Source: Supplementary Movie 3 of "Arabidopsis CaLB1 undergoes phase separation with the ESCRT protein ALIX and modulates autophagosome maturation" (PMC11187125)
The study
The authors work on autophagy in Arabidopsis seedlings under salt stress. They examine CaLB1, a protein with a C2 domain (a type of domain that often binds membrane lipids), and ask where it is in the cell and whether it has a role in autophagy.

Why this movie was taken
It belongs to a set of time-lapse recordings following CaLB1 and an autophagosome marker together in living cells. The 5-day-old seedlings express CaLB1-GFP from its own promoter (green) and mRFP-ATG8a from the UBQ10 promoter (shown in magenta), which marks autophagic membranes. They were treated with 150 mM NaCl for 2 hours before confocal imaging. Single small field, two colours overlaid, 20 frames; the legend gives 1.7 s between frames (the general methods say 2 s). No clock or scale bar is visible in the frames seen, and the scale is not given. The legend does not name the tissue; other confocal images in the paper are of root epidermis.

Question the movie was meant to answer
How do the CaLB1 and ATG8a signals relate to each other in space, and does that relationship change or stay the same over time?

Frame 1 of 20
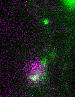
Two hours of salt have pushed this seedling cell, probably root epidermis, into conditions under which plants step up autophagy. In that process a cup of membrane, the phagophore, expands around cytoplasm, closes into a double-membraned autophagosome and delivers its cargo to the vacuole. ATG8a, once attached to phosphatidylethanolamine, coats the growing membrane and stays on the inner face after closure, so mRFP-ATG8a reports autophagic structures from early cup to finished vesicle. CaLB1 carries a C2 domain, a fold that in many proteins docks onto acidic phospholipids, often with calcium. It could therefore sit on the autophagic membrane itself or on a neighbouring compartment that supplies or meets it.

Here the two proteins share only part of their territory. One ATG8a-rich structure has a region with little CaLB1, while on one flank a compact spot holds both proteins. Further CaLB1 foci lie against its side with little ATG8a, and another CaLB1 punctum stands well away with none evident, so CaLB1 is not confined to autophagic membranes. Partial overlap could mean a CaLB1 domain on the phagophore, or separate organelles touching below the resolution limit. A single frame cannot distinguish lasting attachment from chance passing; whether they move together will.

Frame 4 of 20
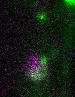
The CaLB1 and ATG8a structures stay together over about 5 s with much the same layout: an ATG8a-rich region, a zone holding both proteins at one end, and a CaLB1 focus along the flank. In an epidermal cell, streaming organelles can pass one another within a second or two, so this persistence makes a chance crossing less likely. It is not yet a strong test, because the group has shifted only slightly and little joint travel has been seen.

CaLB1 neither spreads through the ATG8a-rich region nor leaves it. That would fit a membrane subdomain, or a separate compartment held at a contact, perhaps through the C2 domain's lipid binding. The shared zone is steady for three frames, then its CaLB1 peak drops by about 40% and spreads out in the last; a single dim frame could be focus rather than protein loss. The lone CaLB1 punctum shifts the same way as the ATG8a body and about as far, with some extra sideways movement, so its independence is not yet shown.

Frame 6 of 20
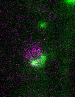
The group now gives a first real test of joint travel: over about 3.4 s the ATG8a-rich body and the CaLB1 zone at its end move the same way by a similar distance, a little over half the body's own diameter. The lone CaLB1 punctum travels the opposite way, toward them, so drift of the whole field cannot explain this. Joint movement supports physical coupling, through CaLB1 on the autophagic membrane or a tethered neighbour, though a shared stream of cytoplasm could also carry both.

The flank CaLB1 focus hardly moves while the ATG8a body slides past it, so it ends up close to the end zone, and together they edge one side of the body. That weakens my idea that this focus is fixed at a contact; it may be a separate, mobile compartment. CaLB1 is again bright in the end zone, arguing against protein loss earlier. The zone has tightened into a smaller, brighter focus, and by the end of the interval ATG8a is at least as strong inside it as in the rest of the body, so the two proteins still share this spot.

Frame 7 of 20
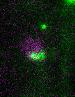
The ATG8a body and its CaLB1 zone make another joint step within about 1.7 s, again toward the lone CaLB1 punctum, which moves slightly the opposite way. CaLB1 stays on the body's trailing side. A repeated step with the same polarity strengthens the case for physical coupling, although one cytoplasmic stream could still carry both.

The flank CaLB1 focus now travels the same way, though less far than the end zone, and the two meet in one broad patch. This tempers my last note: the focus may be mobile, but it is not simply being left behind. The two foci could have fused, become tethered, or merely come too close to resolve; if they separate later, fusion becomes unlikely.

ATG8a is not leaving the structure: its total signal in the body is unchanged over the step. It looks paler beside the patch mainly because some of its strongest signal lies within the CaLB1 patch itself, on the side of the original end zone. Here CaLB1 and ATG8a overlap within the optical limit rather than only touching at an edge.

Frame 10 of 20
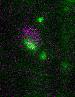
The ATG8a body keeps a CaLB1 zone at its trailing edge while another CaLB1 focus drops away, so the two foci probably reflect different kinds of association. The patch I could not resolve earlier first opens into three neighbouring foci. In the last 1.7 s step, the two nearest the body, now merged into one elongated zone, move with ATG8a by a similar distance, while the third stays almost still and is left behind. This makes fusion of the whole patch unlikely and favours a separate CaLB1 compartment that met the body briefly.

The retained zone sits on the rim of the body, yet ATG8a is present within it at about the level of the rest of the body, whereas the focus left behind carries no evident ATG8a. That fits a CaLB1-rich patch of autophagic membrane, or a neighbour pressed too closely to resolve. Coupling is more likely than before: since about 5 s, body and zone have travelled together for roughly one and a half body diameters, while the lone CaLB1 punctum has gone back and forth to end almost where it was. It is not proven, because in these last steps that punctum moves the same way as the body, so streaming may contribute.

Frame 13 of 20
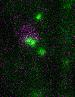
The CaLB1 zone stays docked against the ATG8a body for another 5 s, but it behaves as at least two mobile foci rather than one fixed patch. It resolves into two for the next two frames, then closes into one compact patch, so the merging I described earlier was probably close packing rather than fusion.

ATG8a seems to arch over the nearer focus in the overlay, most clearly in the frame before last, but this is not good evidence for a cup. ATG8a continues under that focus, at body level in the first frame and somewhat lower in the next two, instead of leaving a clear hollow. A strong CaLB1 signal masks a weaker ATG8a signal in the same place. A CaLB1 patch on the margin of a rounded autophagic body explains the view as well as a phagophore opening does.

The body itself barely travels here, so this interval tests persistence of contact more than joint movement. The third CaLB1 focus, which I thought had been left behind, now edges back toward the group, so its separation was not a lasting departure. The lone punctum wanders but keeps roughly its distance from the body, still without evident ATG8a.

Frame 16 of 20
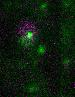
One CaLB1 focus now looks like the ATG8a body's persistent partner. In the first step, body and focus move the same way by a similar distance, then nearly stop together for the remaining 3.4 s or so. The lone CaLB1 punctum also sets off that way but keeps going after they halt, so a uniform stream carrying everything explains the pairing less well, and physical coupling becomes more likely.

The second CaLB1 focus in the docked patch lags, dims and shifts aside, though it stays nearby. Its separation supports close packing rather than fusion; its dimming could be loss of focus rather than loss of protein.

The retained focus has also moved inward. It sat near the rim of the ATG8a body before, and now lies about halfway between rim and centre, so ATG8a appears on most sides of it. ATG8a is also present at the focus itself, at least as strongly as in the rest of the body and most strongly in the last frame. So the two proteins overlap here, and the apparent cap or ring is not a hollow phagophore closing around CaLB1. CaLB1 may be sliding over the autophagic surface, or the body may be turning beneath the optical plane.

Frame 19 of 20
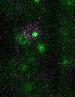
The retained CaLB1 focus keeps its partnership with the ATG8a body for another 5 s or so, but the pair is not rigid. The focus first dips away slightly, then moves sideways while the ATG8a body barely follows; in the last step focus and body move toward each other, so the focus again lies well inside the body's outline. This suggests a flexible tether or a deformable or turning membrane rather than two labels fixed to one stiff structure.

The second CaLB1 focus briefly packs against the first, then spreads out and shifts the opposite way, leaving ATG8a between them. That further weakens fusion and leaves one lasting partner among several CaLB1 compartments. The third focus edges closer but does not join, and the lone punctum reaches the edge of the field.

ATG8a seems to pass from a cap with a side arm to a flat band to a dim partial ring, but ATG8a is still found at the CaLB1 focus in all three frames, so none of these views shows an empty centre or closure. The total ATG8a signal of the body falls by about a third over the interval. It has been fading throughout together with the surrounding background, so bleaching probably contributes and the fading is not evidence that ATG8a leaves the membrane.

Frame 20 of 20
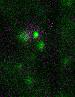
The retained CaLB1 focus ends the recording still with the ATG8a body, about 32 s after the start, so this association far outlasts a passing encounter. Over the last 1.7 s the focus shifts only slightly and stays compact, well inside the body's outline. For the first time ATG8a within it drops to about the level expected if none were there, although it was clearly present one frame earlier. Total ATG8a in the body is unchanged over this step, so this is a small rearrangement or noise in one frame, not ATG8a loss or a completed ring.

The second CaLB1 focus, which had spread out, gathers again against the ATG8a flank, and here ATG8a does overlap it. The third moves slightly closer but remains separate. CaLB1 compartments therefore seem to approach and leave the body repeatedly while one stays.

Overall, the movie supports a lasting, flexible association in which a compact CaLB1 focus partly overlaps a larger ATG8a body, rather than uniform co-labelling. CaLB1 may mark a membrane subdomain or a tightly tethered compartment, perhaps held by its C2 domain; neither this choice nor a role in autophagosome growth is settled here.

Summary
Plant cells under salt stress increase autophagy: a phagophore grows around cytoplasm, closes, and carries its contents to the vacuole. In Arabidopsis seedlings the rise peaks within about 30 min of salt and then settles (PMC5572379), so this 2 h sample probably comes after the peak. Lipid-anchored ATG8a marks the membrane. CaLB1 probably binds membranes through its C2 domain.

One ATG8a body kept CaLB1 with it for the whole 32 s. At 0 s the two proteins overlapped at one end, while other CaLB1 foci lay on the flank or far off. Between about 5 and 15 s the body travelled some one and a half of its own diameters with CaLB1 at its trailing side, while a lone CaLB1 punctum ended almost where it began. CaLB1 foci packed together and separated, and one was left behind near 15 s. From about 20 s the CaLB1 zone was one bright, compact focus, and it lay farther inside the body's outline than before, with a dimmer second focus shifting beside it. ATG8a was present at the bright focus in nearly every frame, so apparent caps and rings around it were not empty cups. By 32 s it was still there, with two other foci nearby. The lone punctum, without evident ATG8a, left the field. ATG8a faded to under a third of its starting signal, probably largely by bleaching. I saw no phagophore closure, growth or delivery to the vacuole.

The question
The movie answers partly. CaLB1 and ATG8a are closely associated and partly overlap, and this persists while its geometry changes. CaLB1 first covers a broad zone containing about half of the ATG8a signal, then compact foci containing about a fifth. Frame 1 shows broad overlap; frames 6 and 10 show CaLB1 at the trailing edge after joint travel; frame 16 shows strong ATG8a at the retained focus; frame 20 shows them still together, though with little ATG8a in that focus. The lone punctum and the focus left behind by frame 10 show that not all CaLB1 is attached.

The legend presents this movie as CaLB1 appearing on autophagic membranes. CaLB1 is already there in the first frame, so a first arrival is not recorded; what I can see is CaLB1 foci joining, leaving and shifting position on the body. Because foci merged optically, I cannot prove that the same one stayed throughout. One body at this resolution cannot separate a membrane subdomain from a tethered compartment, and without an untreated control the movie cannot show salt dependence.

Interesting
First, several CaLB1 foci approach and separate while CaLB1 stays at the body. They could be endosomal or trans-Golgi vesicles that meet autophagic membranes, perhaps supplying lipid. Multivesicular bodies are another candidate: in Arabidopsis roots the adaptor CFS1 is thought to link autophagosomes to them, forming amphisomes (PMC9584626). I am fairly confident of the movements, but their identity is a guess. Three-colour imaging with TGN, late-endosome and ER markers would test it.

Second, the CaLB1 focus shifts from the rim toward the body's centre in later frames while ATG8a stays present at it. CaLB1 could slide over the autophagic surface, the body could turn, or the focus could be a neighbour lying above or below it. I am moderately confident of the shift and of the overlap, which exceeds the signal spill seen at CaLB1 puncta without ATG8a; the cause is a guess. Fast volume super-resolution imaging, correlative electron microscopy, and rim markers such as ATG2 or ATG18a could decide.

Third, the pair moves in steps, with relative sliding. The authors' other two movies also show small CaLB1 puncta at the margin of larger ATG8a bodies, so this layout is not peculiar to one body. A flexible tether or a fluid membrane patch could explain it. I am moderately sure of the sliding, though focus or scan timing could contribute. Simultaneous two-channel volume imaging, actin disruption and C2 lipid-binding mutants would test this.

